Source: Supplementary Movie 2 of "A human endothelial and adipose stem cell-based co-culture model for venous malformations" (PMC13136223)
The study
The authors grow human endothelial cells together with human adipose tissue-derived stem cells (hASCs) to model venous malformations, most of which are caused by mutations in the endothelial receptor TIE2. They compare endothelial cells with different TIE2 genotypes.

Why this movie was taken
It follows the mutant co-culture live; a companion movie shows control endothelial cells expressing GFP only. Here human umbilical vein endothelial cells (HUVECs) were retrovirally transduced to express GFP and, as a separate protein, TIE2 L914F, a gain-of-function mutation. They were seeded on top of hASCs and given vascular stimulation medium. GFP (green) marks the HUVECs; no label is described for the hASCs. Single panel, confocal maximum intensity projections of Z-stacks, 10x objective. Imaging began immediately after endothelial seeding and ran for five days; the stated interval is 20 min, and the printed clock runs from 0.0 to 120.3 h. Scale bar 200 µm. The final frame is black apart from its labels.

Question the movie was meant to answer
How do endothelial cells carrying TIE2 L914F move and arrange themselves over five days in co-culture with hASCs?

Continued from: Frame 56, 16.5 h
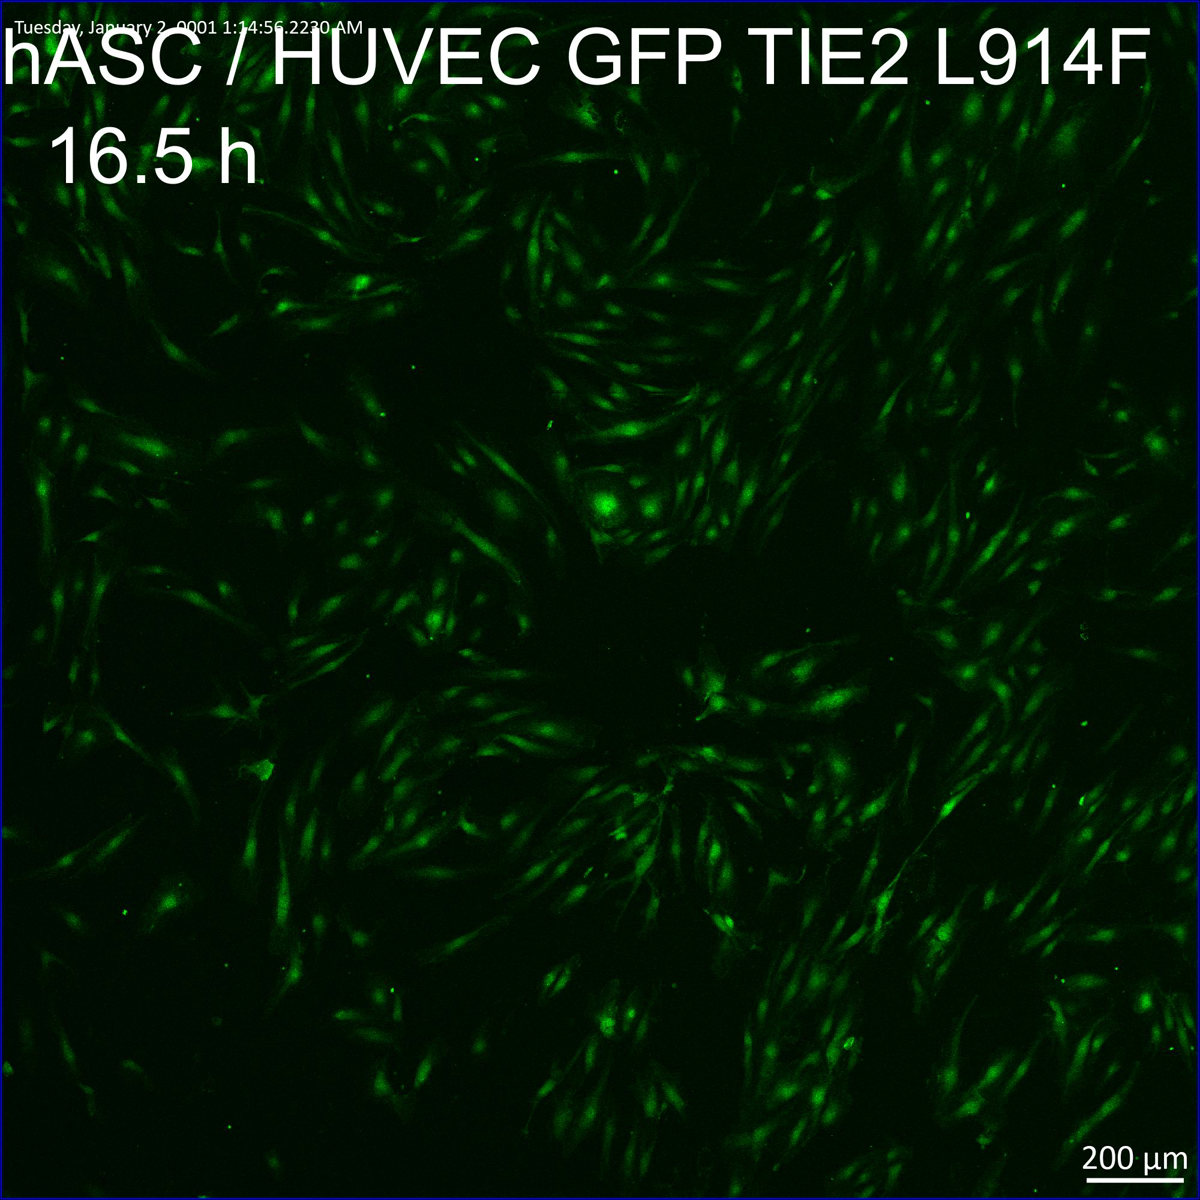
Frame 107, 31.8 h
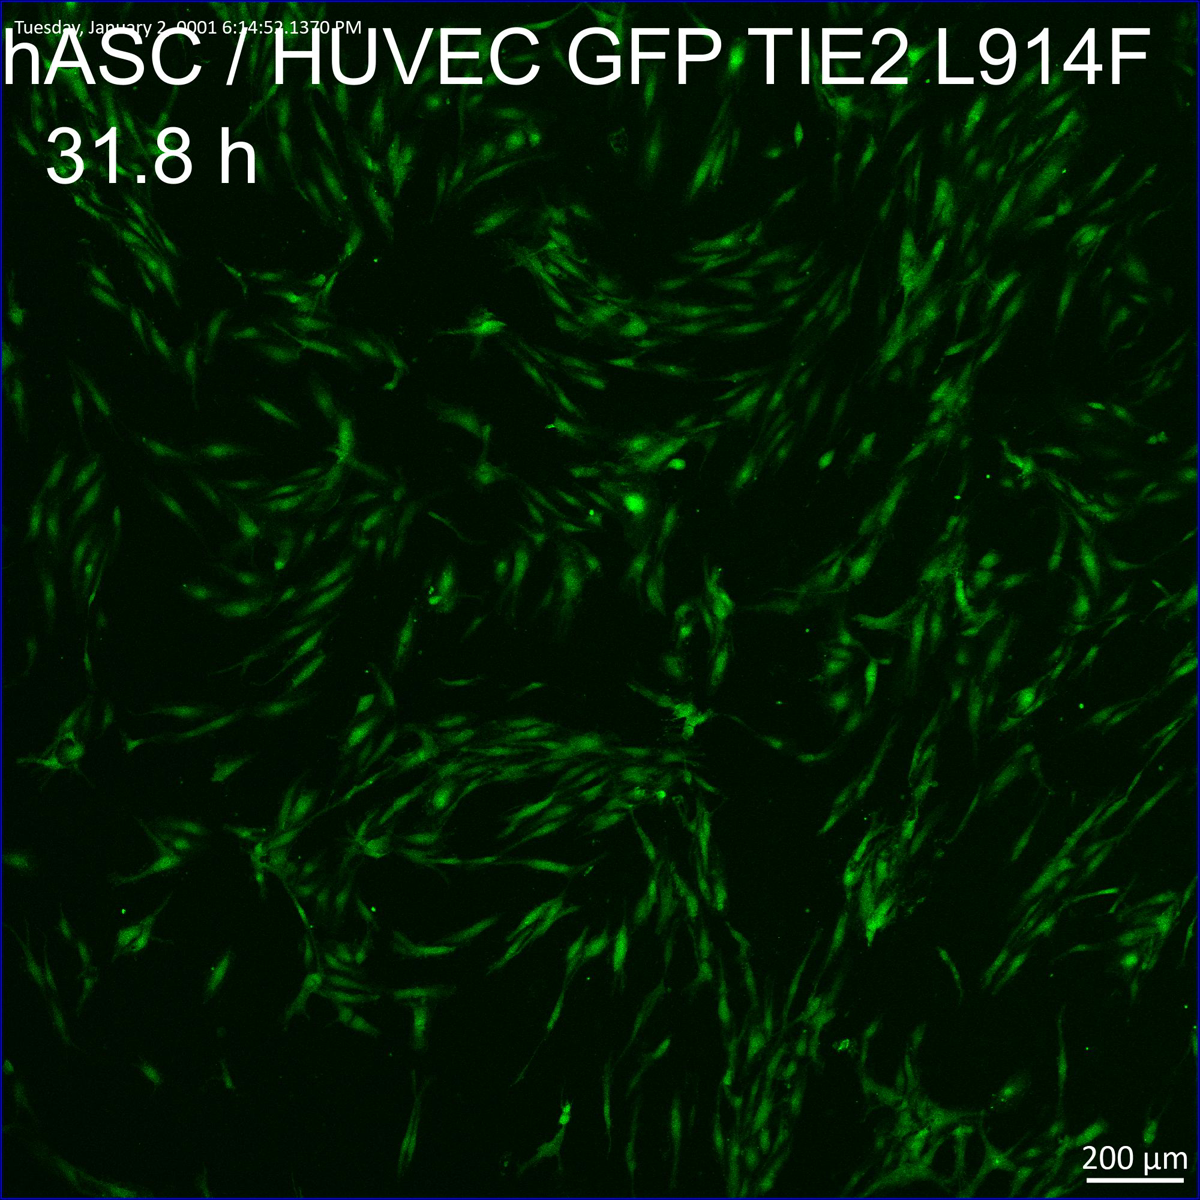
The HUVECs are moving from shared alignment toward early network assembly, gathering into denser streams with branched cells at some junctions. Right of the fan, cells leave the space between the central arch and the right-hand stream, opening a new gap, while the old central gap is partly colonised. Redistribution through migration and contact adhesion probably explains this, perhaps helped by traction on the hASC matrix.

Connections are still provisional. Cells beside the gap draw into a short strand by 21.6 h, bridge toward the right-hand stream by 26.7 h, and have largely separated again by 31.8 h. One irregular cell keeps a long, thin process across the space. At the lower right, touching branched cells form a small mesh, the nearest thing yet to a network.

The population is also growing: resolvable cell bodies in view rise by about a quarter, and below the persistent bright cell one HUVEC rounds, splits into a bright pair and re-spreads between about 21.6 and 23 h. Division therefore contributes, though arrival from outside is not excluded. That bright, rounded cell above the gap persists for about 15 h, too long for ordinary mitosis; arrest, poor spreading or overlap are possible.

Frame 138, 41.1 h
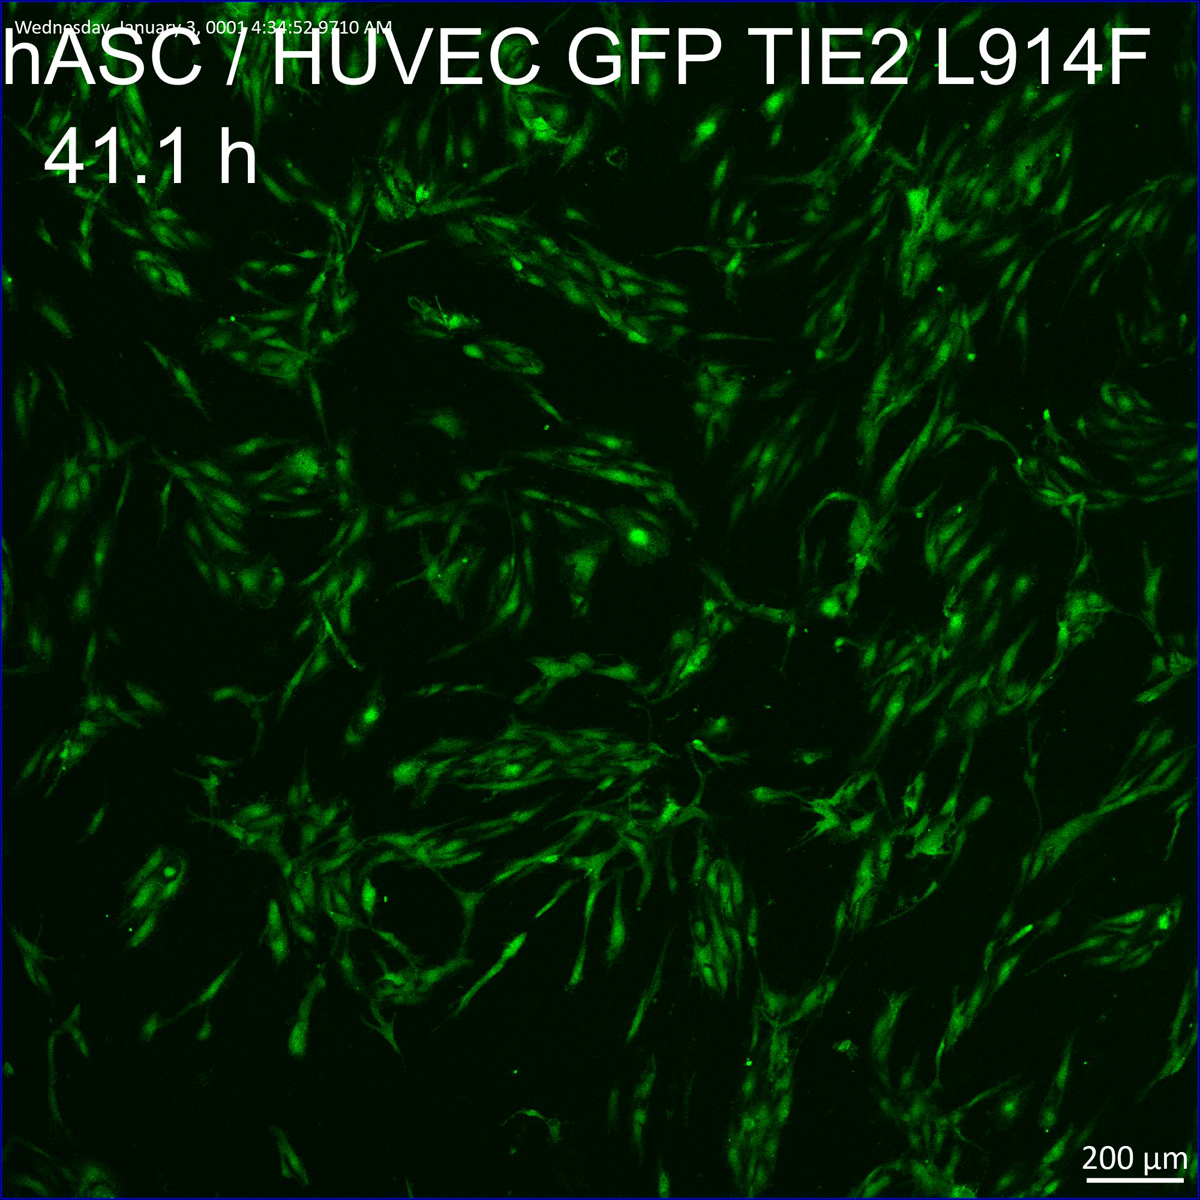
The HUVECs are condensing from loose streams into compact bundles joined by thin processes, so the network is becoming coarser and more branched. The stream right of the old fan tightens into a dense band, and its broad continuity with the right-hand stream breaks up after about 36 h, leaving small islands and wider gaps. The lower central stream similarly draws into separate bundles, while cells at the lower left enclose a rounded HUVEC-free space. Stronger cell-cell adhesion with actomyosin contraction probably drives this, perhaps aided by hASC matrix remodelling.

Connections still turn over. A curved process linking the right-hand stream to its neighbouring cluster appears by 36.6 h and persists, and cells again reach across the central gap. The small lower-right mesh, however, loosens.

The persistent bright cell now shows a broad, flat skirt around its bright centre, so poor spreading no longer explains it; a large, spread cell or overlap fits better. Without the control, none of this condensation can be assigned to L914F.

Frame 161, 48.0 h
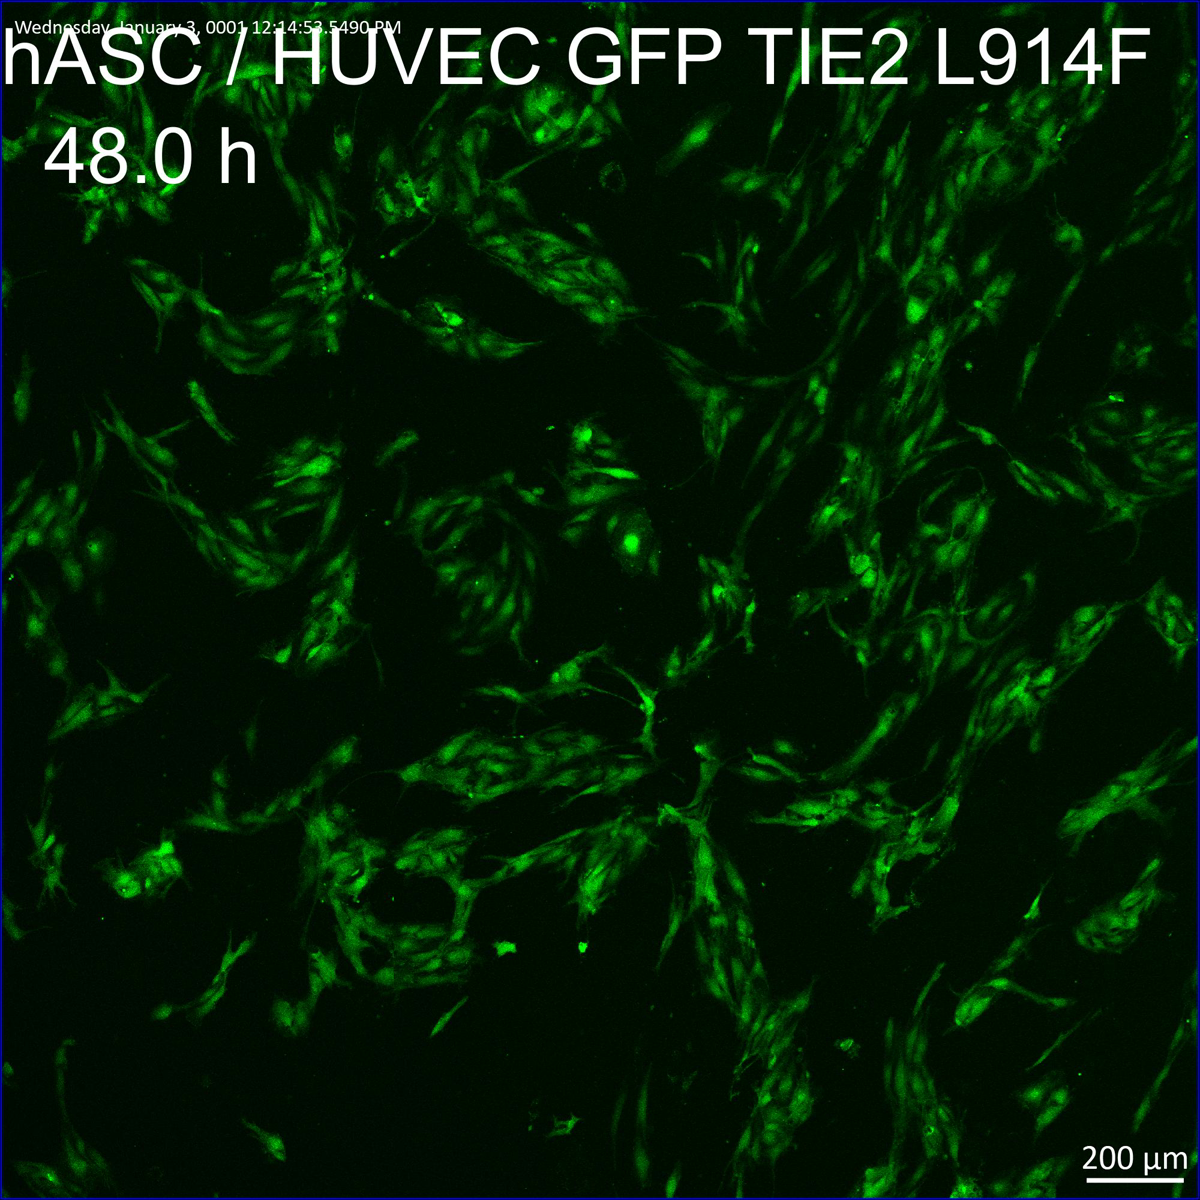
The HUVECs are still condensing into a coarser, branched network, but they keep making and losing connections. Below the old fan, cells along the central arch line up into a long, curved strand that reaches the cluster below by about 42 to 43 h. It thins and breaks after 45.6 h, leaving compact islands around the persistent bright cell. Contractile pull that outstrips junction or matrix adhesion could explain this, as could cells migrating apart.

Other links hold. From about 45.6 h, cells join the clusters beside the dense band to the right-hand stream with a thin, curved bridge. In the lower centre, separate finger-like cells gather into a junction with a thick descending bundle, while those at the lower left thicken the rim of their HUVEC-free space. Such gaps are not proven lumens.

Two isolated cells below the network become compact and bright, through retraction, mitosis or early death. Nothing here separates L914F from normal endothelial remodelling.

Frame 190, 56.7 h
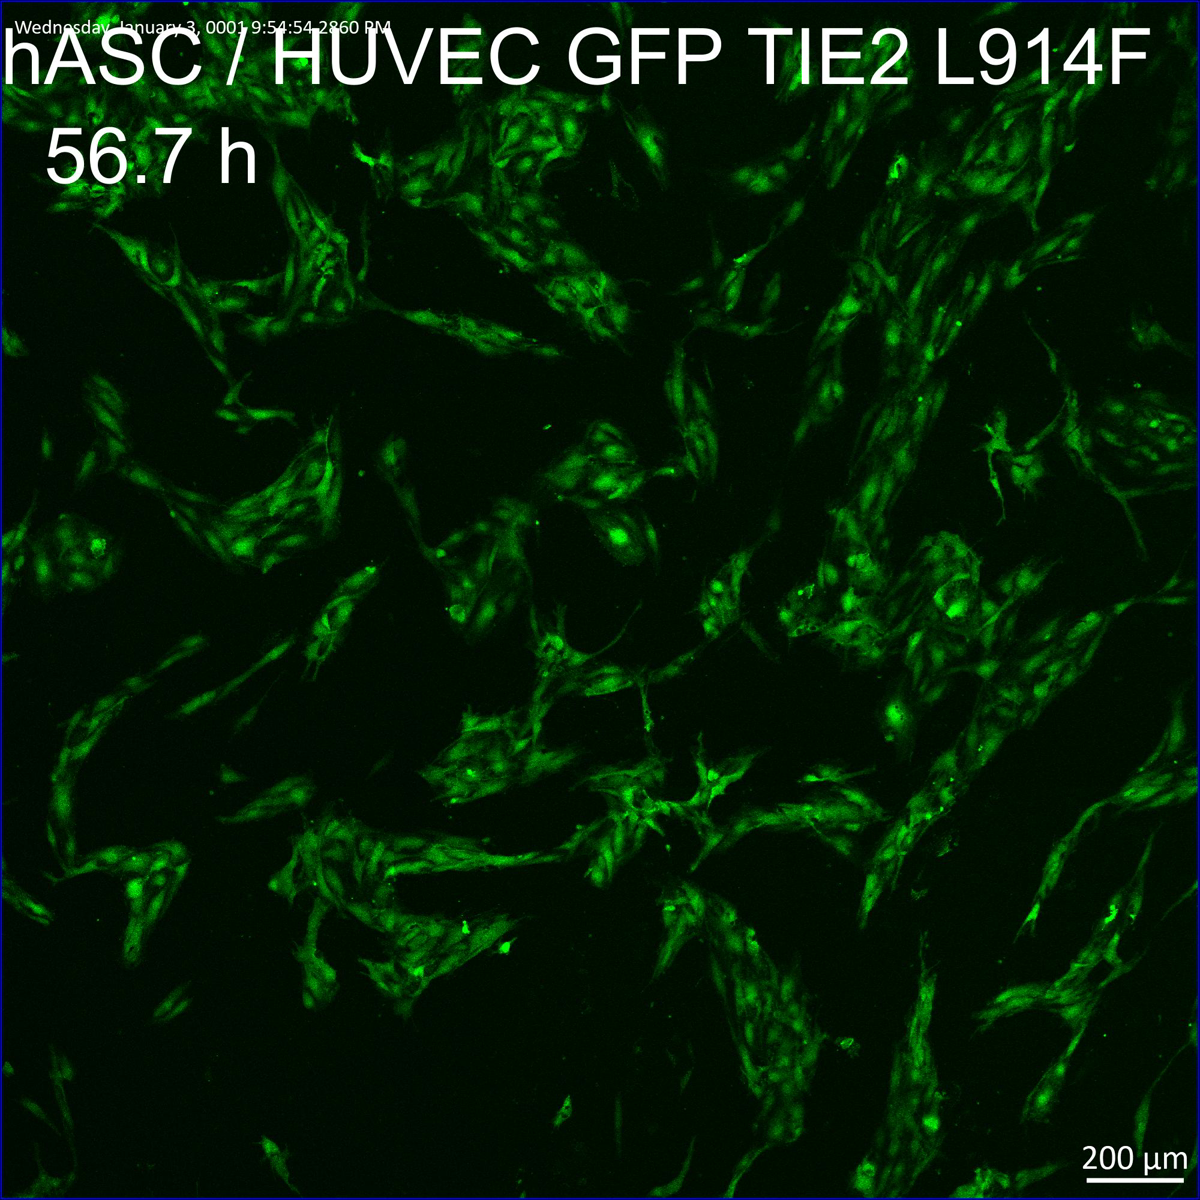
The HUVECs are consolidating into compact, multicellular bundles, but the links between them still fail. The thick descending bundle thins at its upper end by 53.7 h and detaches by 55.2 h, leaving a small star of cells at the old junction and roughly 100 µm between star and bundle. Both sides draw into tighter groups, as expected if actomyosin tension within bundles exceeds what a few junctional cells can hold, though active migration apart is also possible. The branch on the star's right then sends a tapered arm back toward the bundle, ending within about 40 µm of it by 56.7 h, so repair is being attempted.

Other connections form and weaken. The slender cell above the junction reaches down to it, then thins; by 56.7 h its lower part is only a faint process, but the two groups still appear joined. Beside it, cells extend a strand toward the small cluster near the right-hand stream. The thin bridge I described as holding at 48.0 h has gone, and the lower-left ring has opened on one side, weakening any reading of it as a lumen.

At the left and lower right, spindles align into longer cords, so assembly continues alongside breakage.

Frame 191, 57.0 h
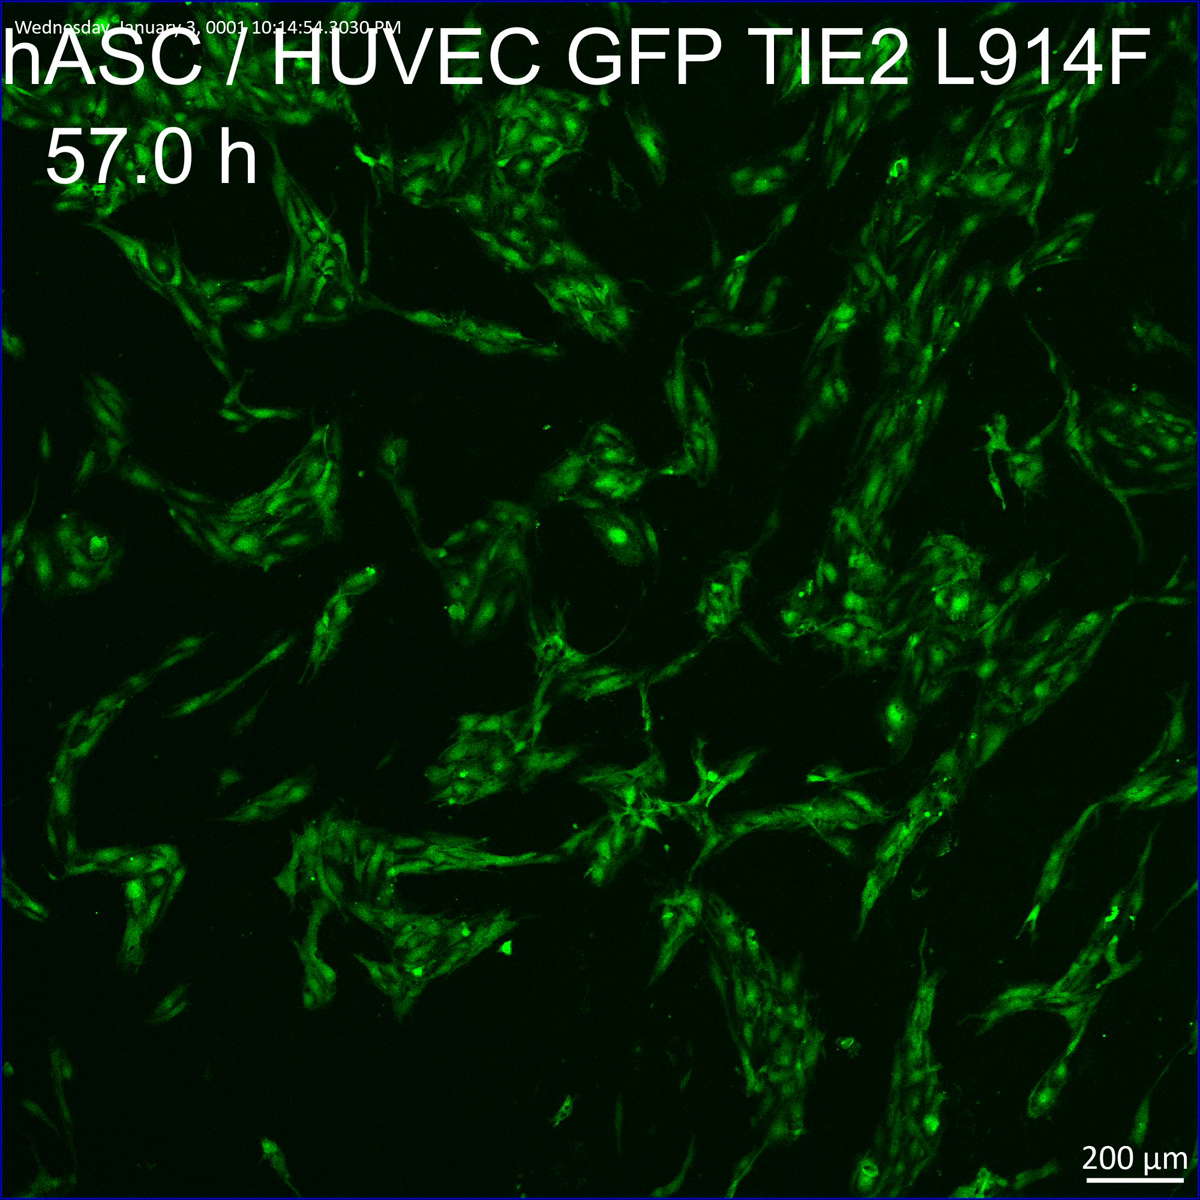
The HUVEC network holds its architecture over this short step, with bundles, links and cell-free gaps almost unchanged. Both clocks advance about 20 min, and most cells shift by less than a cell width. The coarsening described earlier therefore comes from slow migration and contraction accumulated over hours, not from sudden collapse.

Fine processes are the most changeable part. The curved process rising from the central junction looks thinner and fainter, and a faint thread now seems to trail from it toward the persistent bright cell. Stretching into a tether or retraction fibre is likely, although a slight focus change could expose or hide so thin a structure. The descending bundle remains separated from the small star of cells above it, so that break has not been repaired.

The multicellular bundles are steadier, as expected where many junctions and matrix adhesions share the load. No effect specific to L914F can be inferred from this interval.

